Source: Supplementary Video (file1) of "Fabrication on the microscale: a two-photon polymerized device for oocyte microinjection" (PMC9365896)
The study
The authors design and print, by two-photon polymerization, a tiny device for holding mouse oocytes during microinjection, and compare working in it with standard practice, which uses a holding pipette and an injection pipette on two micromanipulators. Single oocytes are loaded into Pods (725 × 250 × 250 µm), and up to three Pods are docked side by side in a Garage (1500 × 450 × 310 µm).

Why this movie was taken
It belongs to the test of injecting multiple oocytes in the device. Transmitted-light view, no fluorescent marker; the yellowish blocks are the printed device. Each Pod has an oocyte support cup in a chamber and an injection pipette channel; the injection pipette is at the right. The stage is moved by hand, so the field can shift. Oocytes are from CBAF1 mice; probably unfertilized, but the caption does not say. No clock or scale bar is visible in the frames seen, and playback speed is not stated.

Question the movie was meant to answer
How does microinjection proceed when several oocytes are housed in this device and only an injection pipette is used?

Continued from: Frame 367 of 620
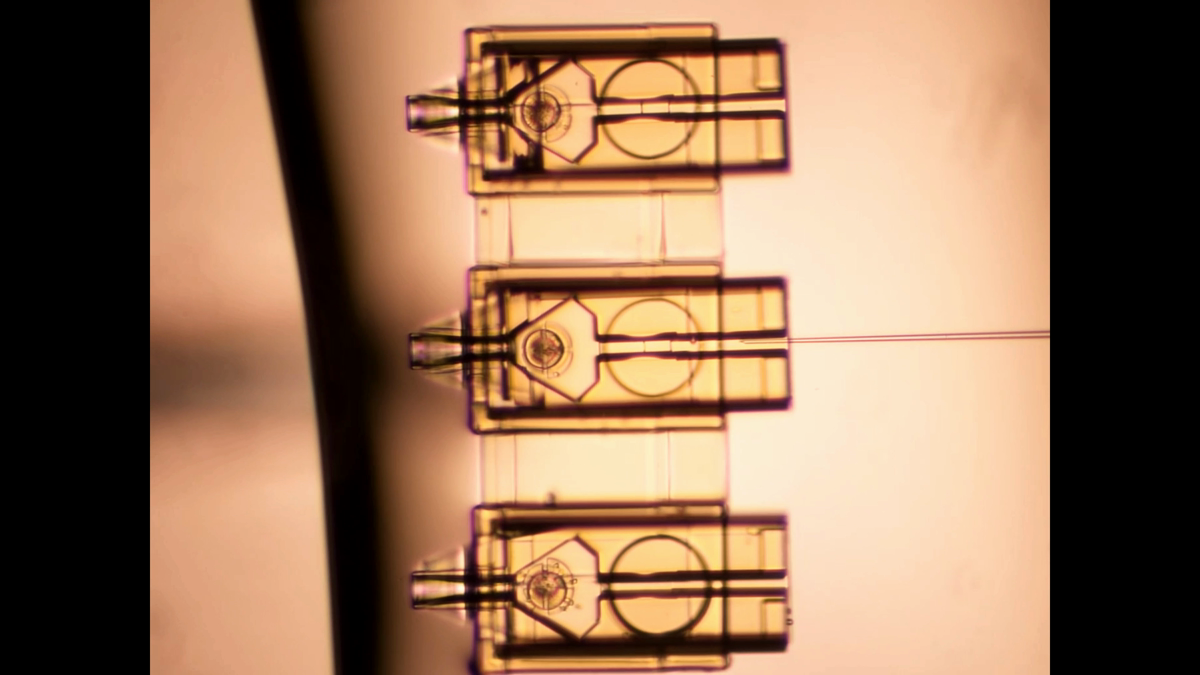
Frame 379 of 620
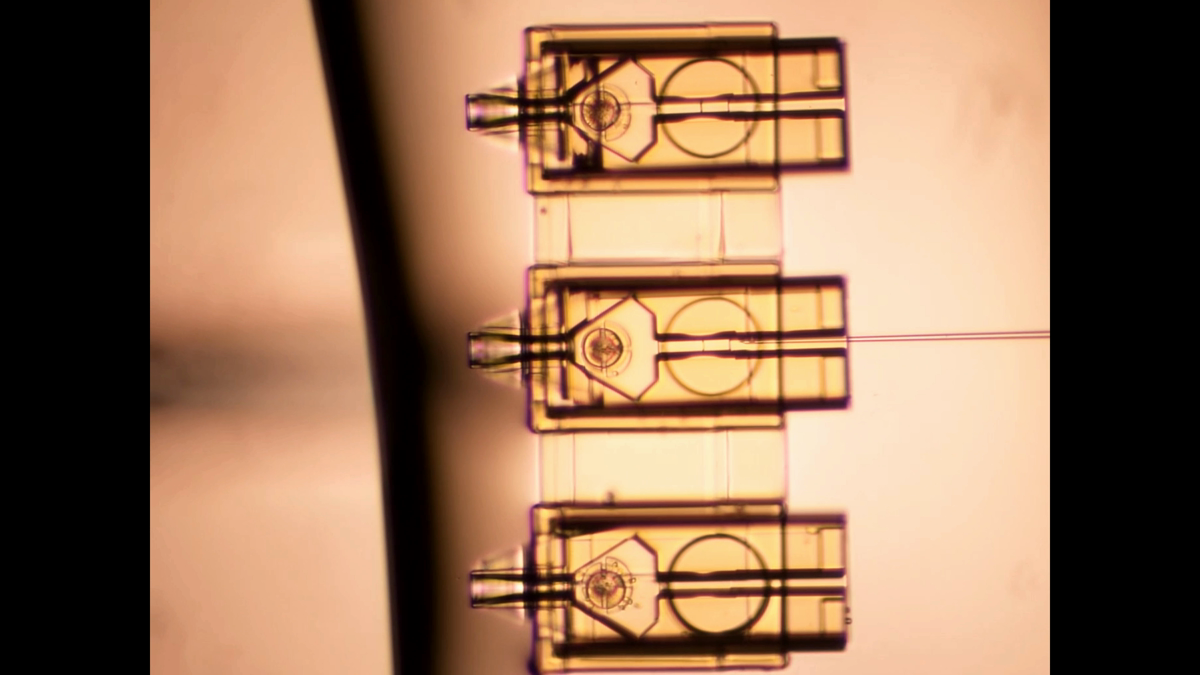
The second oocyte is carried closer to the needle but still shows no mechanical response, so the cell itself has probably not been touched. All three Pods advance together about one and a half oocyte diameters at a fairly even pace, without the abrupt step seen before, towards a tip that hardly moves. The tip, now hard to separate from the channel's printed features, probably lies about three diameters short of the zona pellucida.

The small body at the edge of this oocyte's ring keeps its place, which argues against rolling if it is attached to the cell. The little bodies around the third oocyte also largely keep their arrangement. They are either stuck down or bathed in medium moving with the device, so the approach probably puts little shear on the zonae.

The first oocyte remains round and compact and keeps its place in the cup, still without visible lysis. Only its cup has so far met a needle's push.

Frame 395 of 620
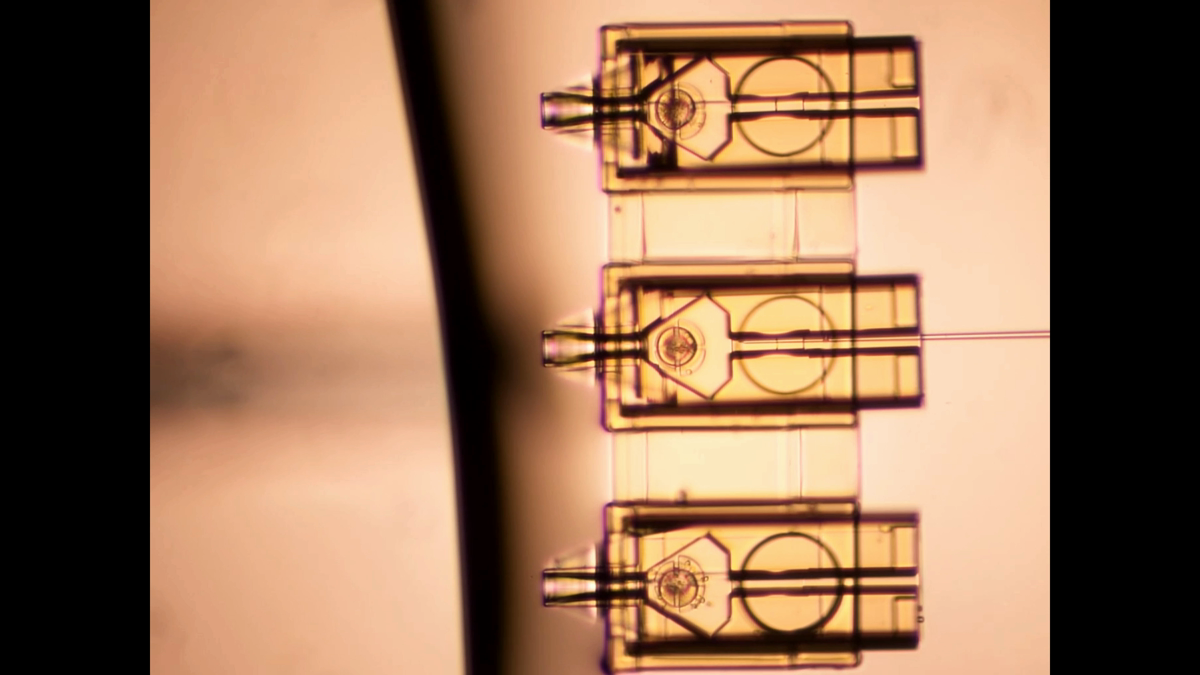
The second oocyte has come within about one diameter of the needle but is still unloaded. All three Pods advance a little under two oocyte diameters, covering more than half the distance quickly at the start and then slowing to a near-stop. The needle hardly moves in the view, and its tip lies inside the inner end of the channel, about 85 µm from the cell's outline, close to the upper wall but still separable from it.

The oocyte stays round, with no visible dent in its zona pellucida or oolemma, and does not roll or lag, even during the quick start. The needle points within about 10 µm of the middle of the cell. In general, a centred push drives an oocyte straight back into its support, whereas an off-centre push tends to roll it, so this near-alignment should help a cup that has no suction. The first oocyte, pushed at a similar offset, went straight back and returned without visible rolling.

The first and third oocytes also keep their seats, and the first remains compact, with no visible lysis.

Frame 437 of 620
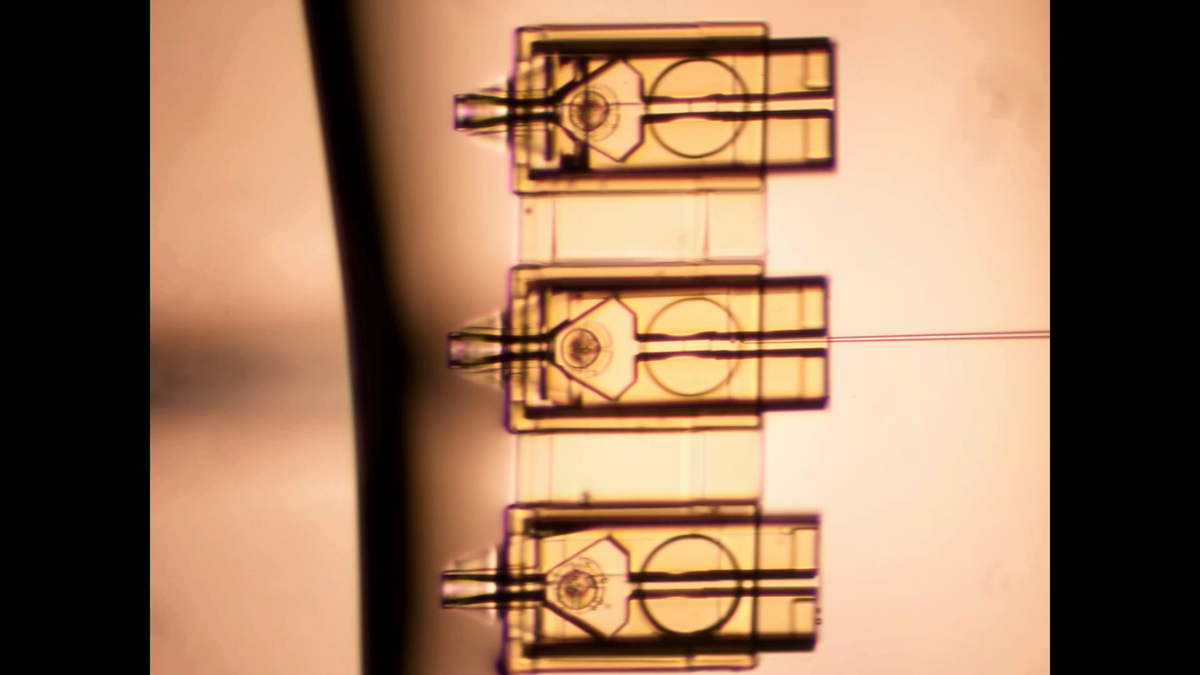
The needle now presses on the second oocyte and drives it back into its cup. As the Pods advance a little over one oocyte diameter, the tip crosses the chamber in plain view, meets the cell's coat and pushes the oocyte about 10 µm deeper. The needle-facing side flattens on either side of the tip and its outline darkens, as zona, oolemma and cortex are bent together. The push is held for a short pause. The first oocyte, untouched in the same frames, stays put to within about 2 µm, so the movement is a response to the needle and the cup is taking the load without suction.

At the closest point the tip reaches about the cell's outline and no farther. In other work on mouse oocytes the needle is placed a third to two thirds of the way into the cell before delivery (PMC8446388), so this looks more like indentation or a very shallow entry; no delivery can be seen. As the Pods then back away by about three and a half diameters, the oocyte recoils at once by about half of its displacement and stays some 4 µm deeper than before. It is not dragged out, and it remains compact, with no leakage or swelling. If it was pierced, it has probably resealed, but later lysis cannot be excluded.

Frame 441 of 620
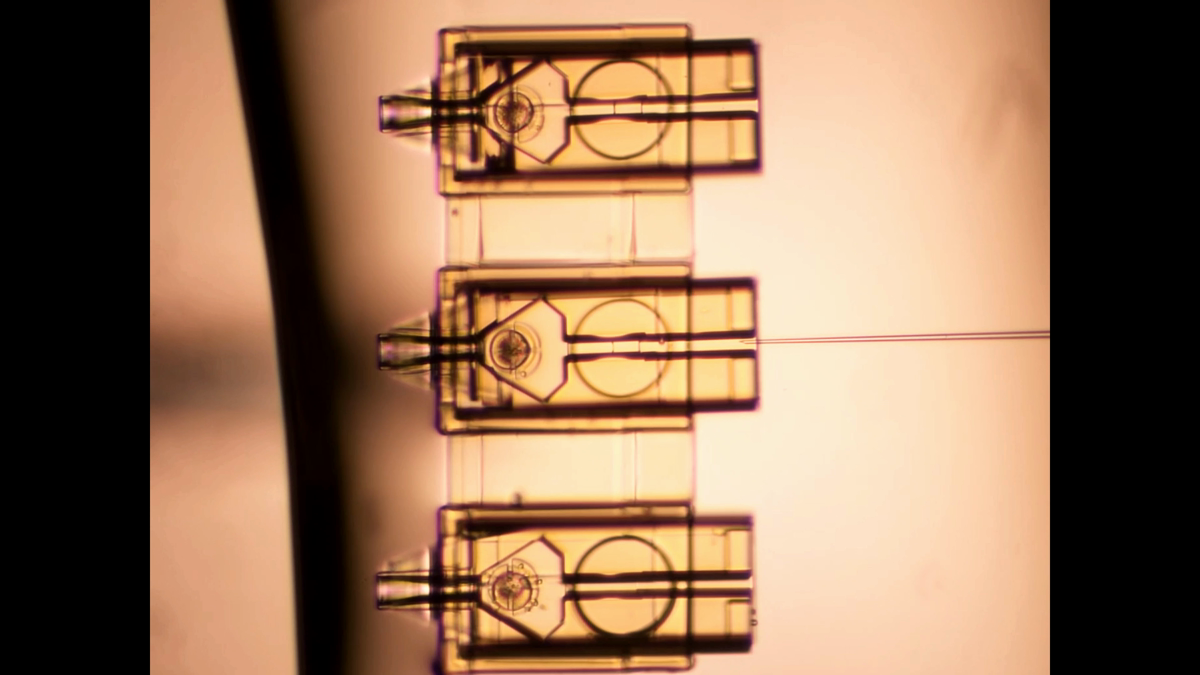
The second oocyte is being left behind by the needle and keeps its seat and compact cytoplasm, with no visible late leakage or collapse. All three Pods back off together by nearly two oocyte diameters, mostly in one quick step that also undoes their slight turn. The tip hardly moves and now lies just inside the channel mouth, roughly five diameters from the cell. If this oocyte was pierced, its membrane and cortex appear to be holding, though slower lysis would not show yet.

The oocyte still sits about 4 µm deeper in its cup than before the push, while the first oocyte has not shifted in its own. Most of the recoil came at once on release and the rest is slow. Isolated oocytes and their zonae relax on both fast and slow timescales after loading (PMC7979617), which could account for this lag; gentle friction against the cup wall is another possibility. The rings also change in appearance as the device turns, so their look alone is a poor guide to the cell's position.

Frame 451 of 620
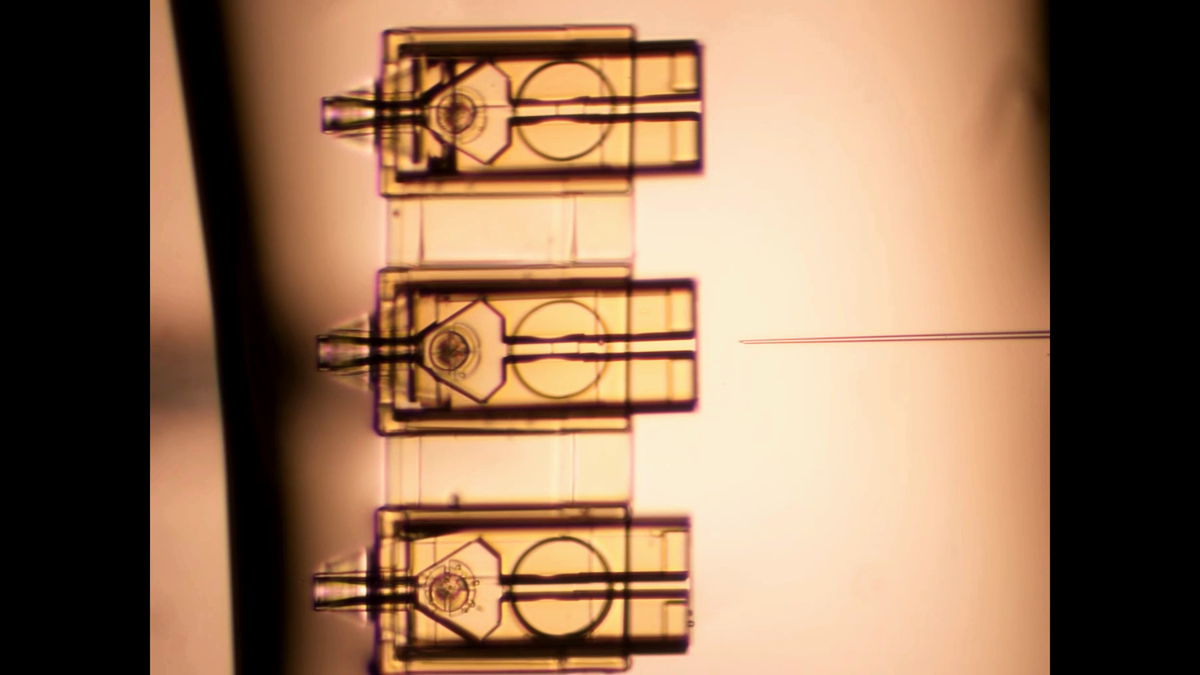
The second oocyte is now fully clear of the needle and stays seated with compact cytoplasm. All three Pods back off a further one and a half oocyte diameters at an uneven pace, while the tip stays nearly still. It emerges into open medium, probably six to seven diameters from the cell. No strand of zona or cytoplasm trails from the tip, although a very fine one could be missed. If the oocyte was pierced, the hole has probably resealed, since the cell shows no swelling, collapse or leakage. An unpunctured cell would look the same, and slow lysis remains possible.

The oocyte remains about 4 µm deeper in its cup than before the push, so the retreat of the dish neither reseats nor dislodges it. Like the first, this cup has held an oocyte against a visible push and released the needle without losing the cell. Penetration and delivery are a separate matter and are still not shown.

The first and third oocytes also keep their seats. As with the first oocyte, clearing the channel probably prepares for a sideways move to the next Pod.

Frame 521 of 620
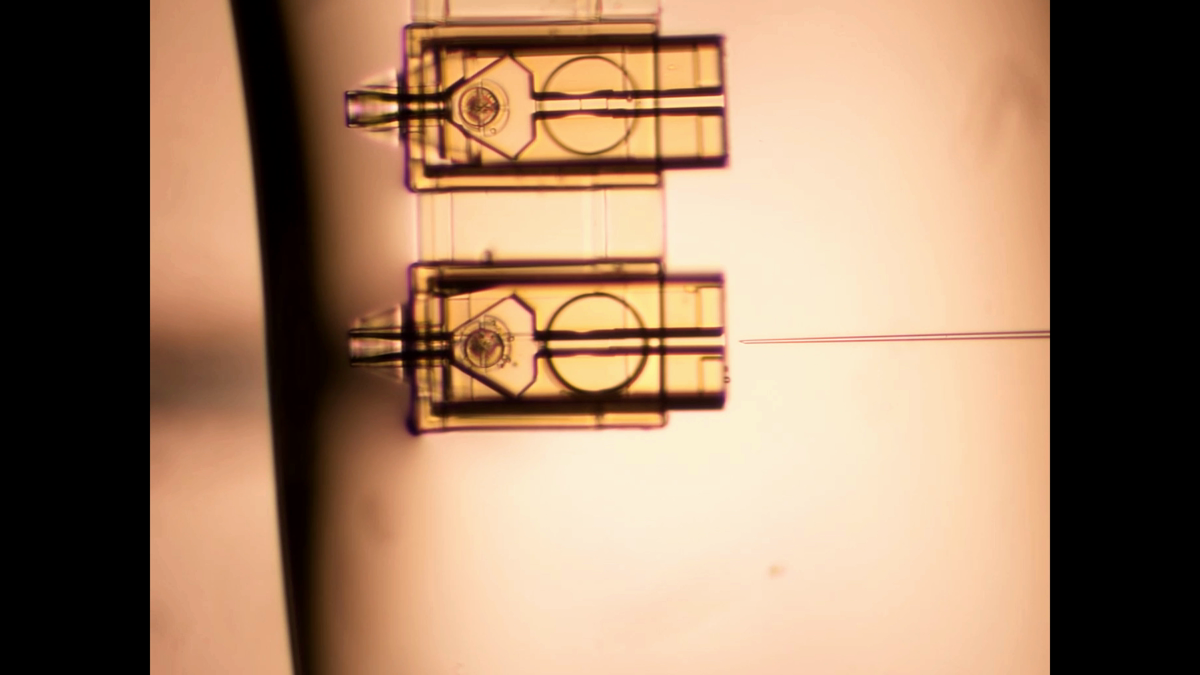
The third oocyte is now next in line, reached without releasing or recapturing a cell. After a brief wait the device slides sideways by one Pod spacing, mostly in a fast phase that then slows, before a final advance of under one oocyte diameter leaves the needle tip just outside the third channel.

The second and third oocytes stay seated, and the small bodies around the third keep their arrangement, so shear on its zona pellucida was probably slight. This oocyte is round and granular, and here looks about as dense as its neighbour; its earlier paleness was probably partly uneven light or focus, and gives little reason to suspect degeneration. Its maturity remains unclear.

The second oocyte still shows no delayed swelling or leakage, which fits a resealed or never-punctured membrane. The first has left the view, so its fate can no longer be followed. A faint line also appears beside the untouched third oocyte with the needle still outside, further supporting a device feature.

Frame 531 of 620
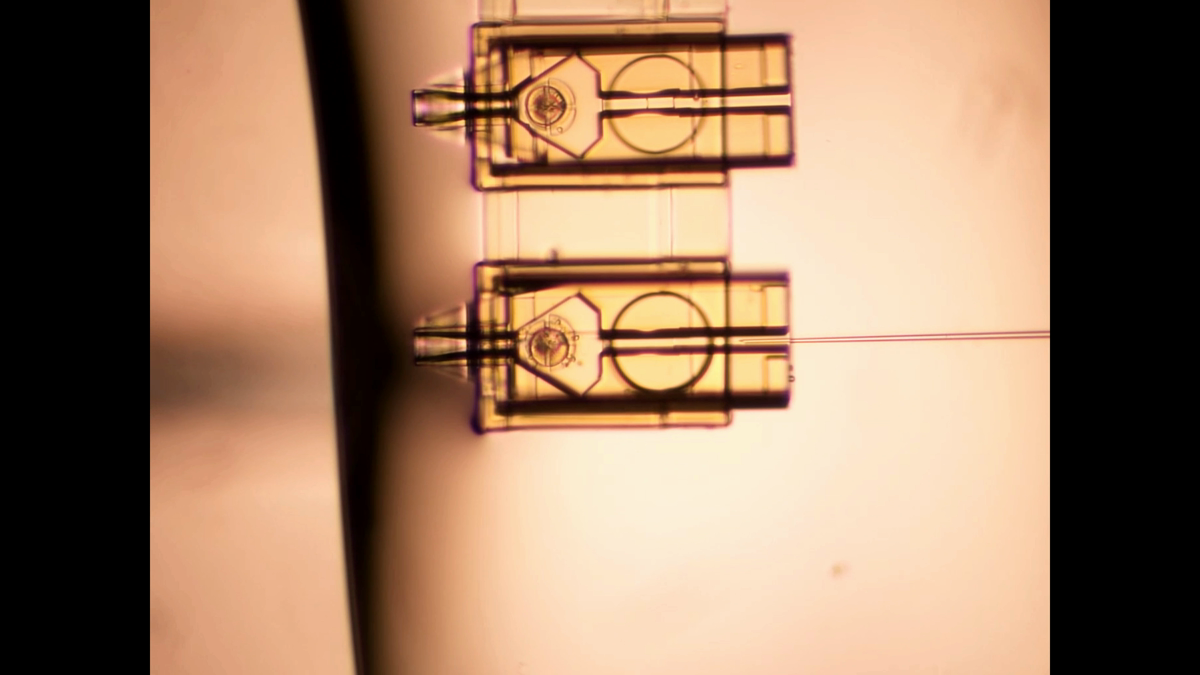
The third oocyte is now on its approach to the needle but remains untouched, so its zona pellucida and cortex still carry no load. Both Pods in view advance together about one and a half to two oocyte diameters, fastest at first, then slowing and continuing gently. The needle tip hardly moves and now lies inside the third channel, roughly four diameters short of the cell.

The third oocyte keeps its place in the cup and does not visibly flatten or lag. The small bodies around it broadly hold their arrangement, which argues against a large roll if they are attached to the zona, though a slight turn could be missed. Its interior looks a little paler again with no contact, so this probably reflects focus or light rather than a change in the cytoplasm.

The second oocyte stays round and compact, still without visible swelling or leakage. That extends its apparent stability but does not show whether it was pierced.

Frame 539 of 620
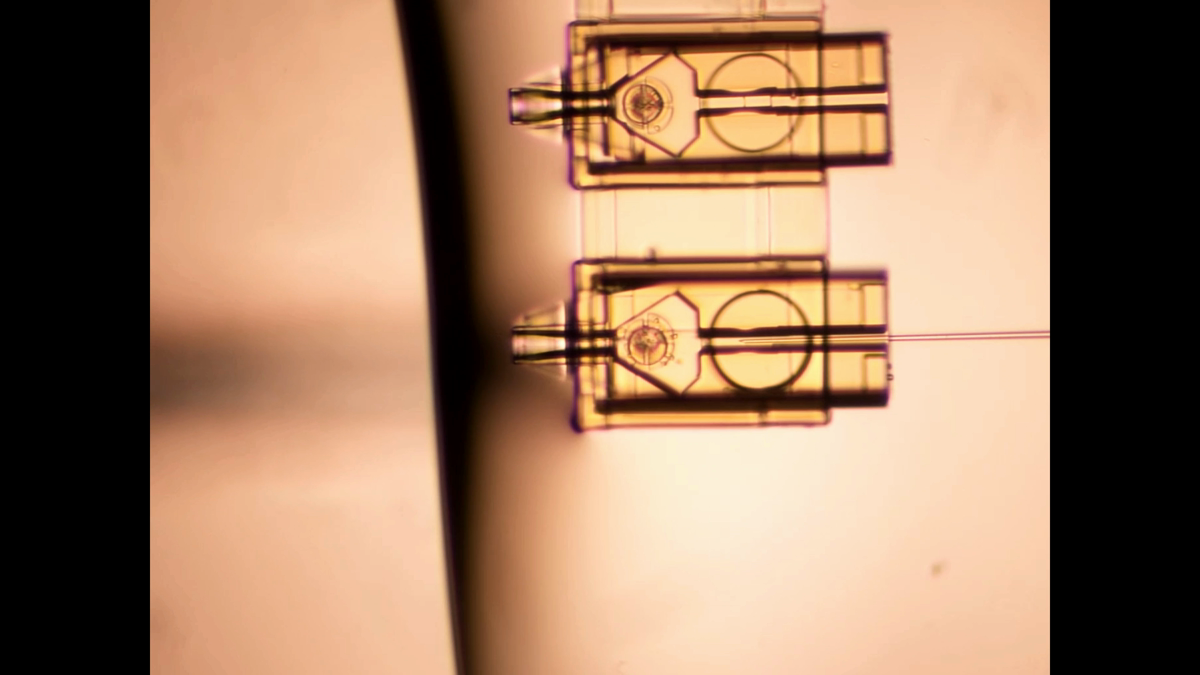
The third oocyte is being carried most of the way to the needle but is still untouched, so its zona pellucida and cortex should bear no load. Both Pods advance about two and a half oocyte diameters, slowly at first, then by about one diameter in a quick step, then more gently. The needle tip stays visible inside the channel and hardly moves, leaving a gap of about two diameters to the cell's outline and a little less to the zona.

The tip points close to the middle of the cell, nearer than it did for the first two oocytes, which should favour a straight push into the cup over rolling. Through the quick step the oocyte keeps its round outline and seat, and the small bodies around it keep their arrangement, again suggesting little shear. This cup has yet to meet a push.

The second oocyte remains compact, with no visible delayed swelling or leakage.

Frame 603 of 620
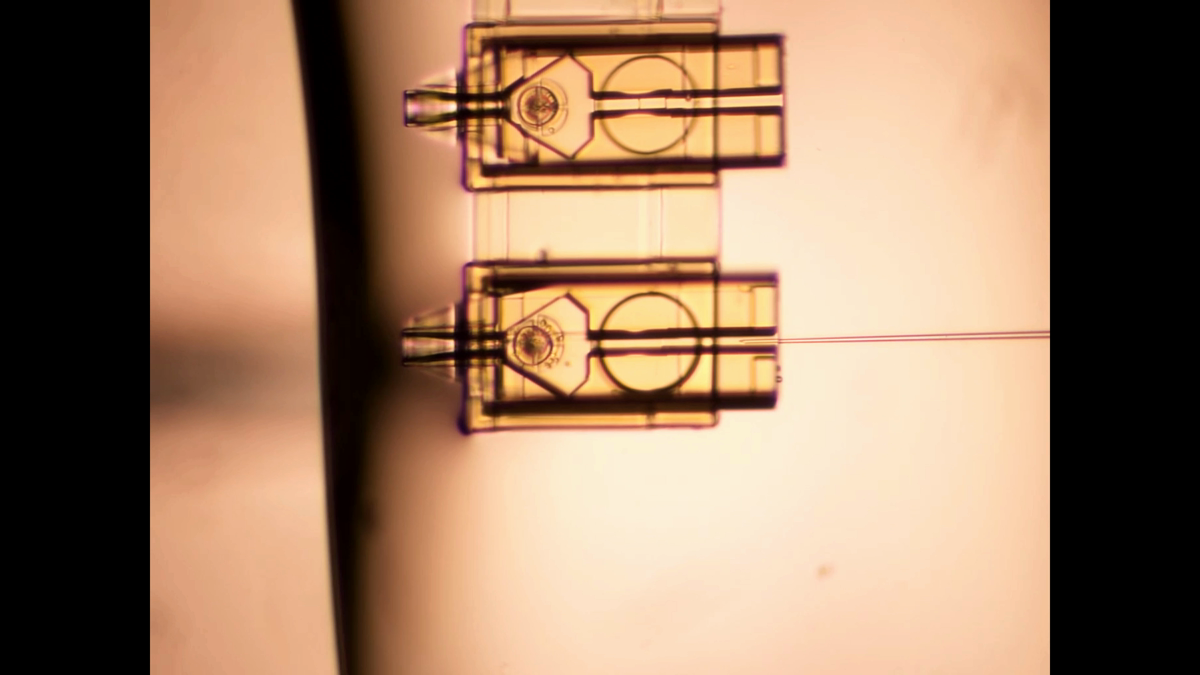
The needle now pushes the third oocyte back into its cup, holds, and withdraws. Both Pods advance nearly two oocyte diameters, and the tip crosses the chamber in view to the small bodies on the cell's needle-facing side. There the oocyte is displaced in one quick step and ends about 12–15 µm deeper, its near face flattened and darkened. The second oocyte, untouched in the same frames, moves by no more than about 2 µm, so the cup is bearing the needle's load.

Throughout the hold the tip stays about 20 µm short of the cell's outline, with small bodies between them. The force therefore seems to pass through these bodies, the zona pellucida and the space beneath it, and piercing of the oolemma looks unlikely here, though a very fine tip out of focus could be missed. On withdrawal by nearly five diameters the oocyte springs back only about half way and stays roughly 7 µm deeper than before. The bodies near it shift along with it, which fits attachment to the zona, while one farther off stays fixed to the device. The cell is not dragged out and shows no swelling or leakage. The second oocyte also remains compact.

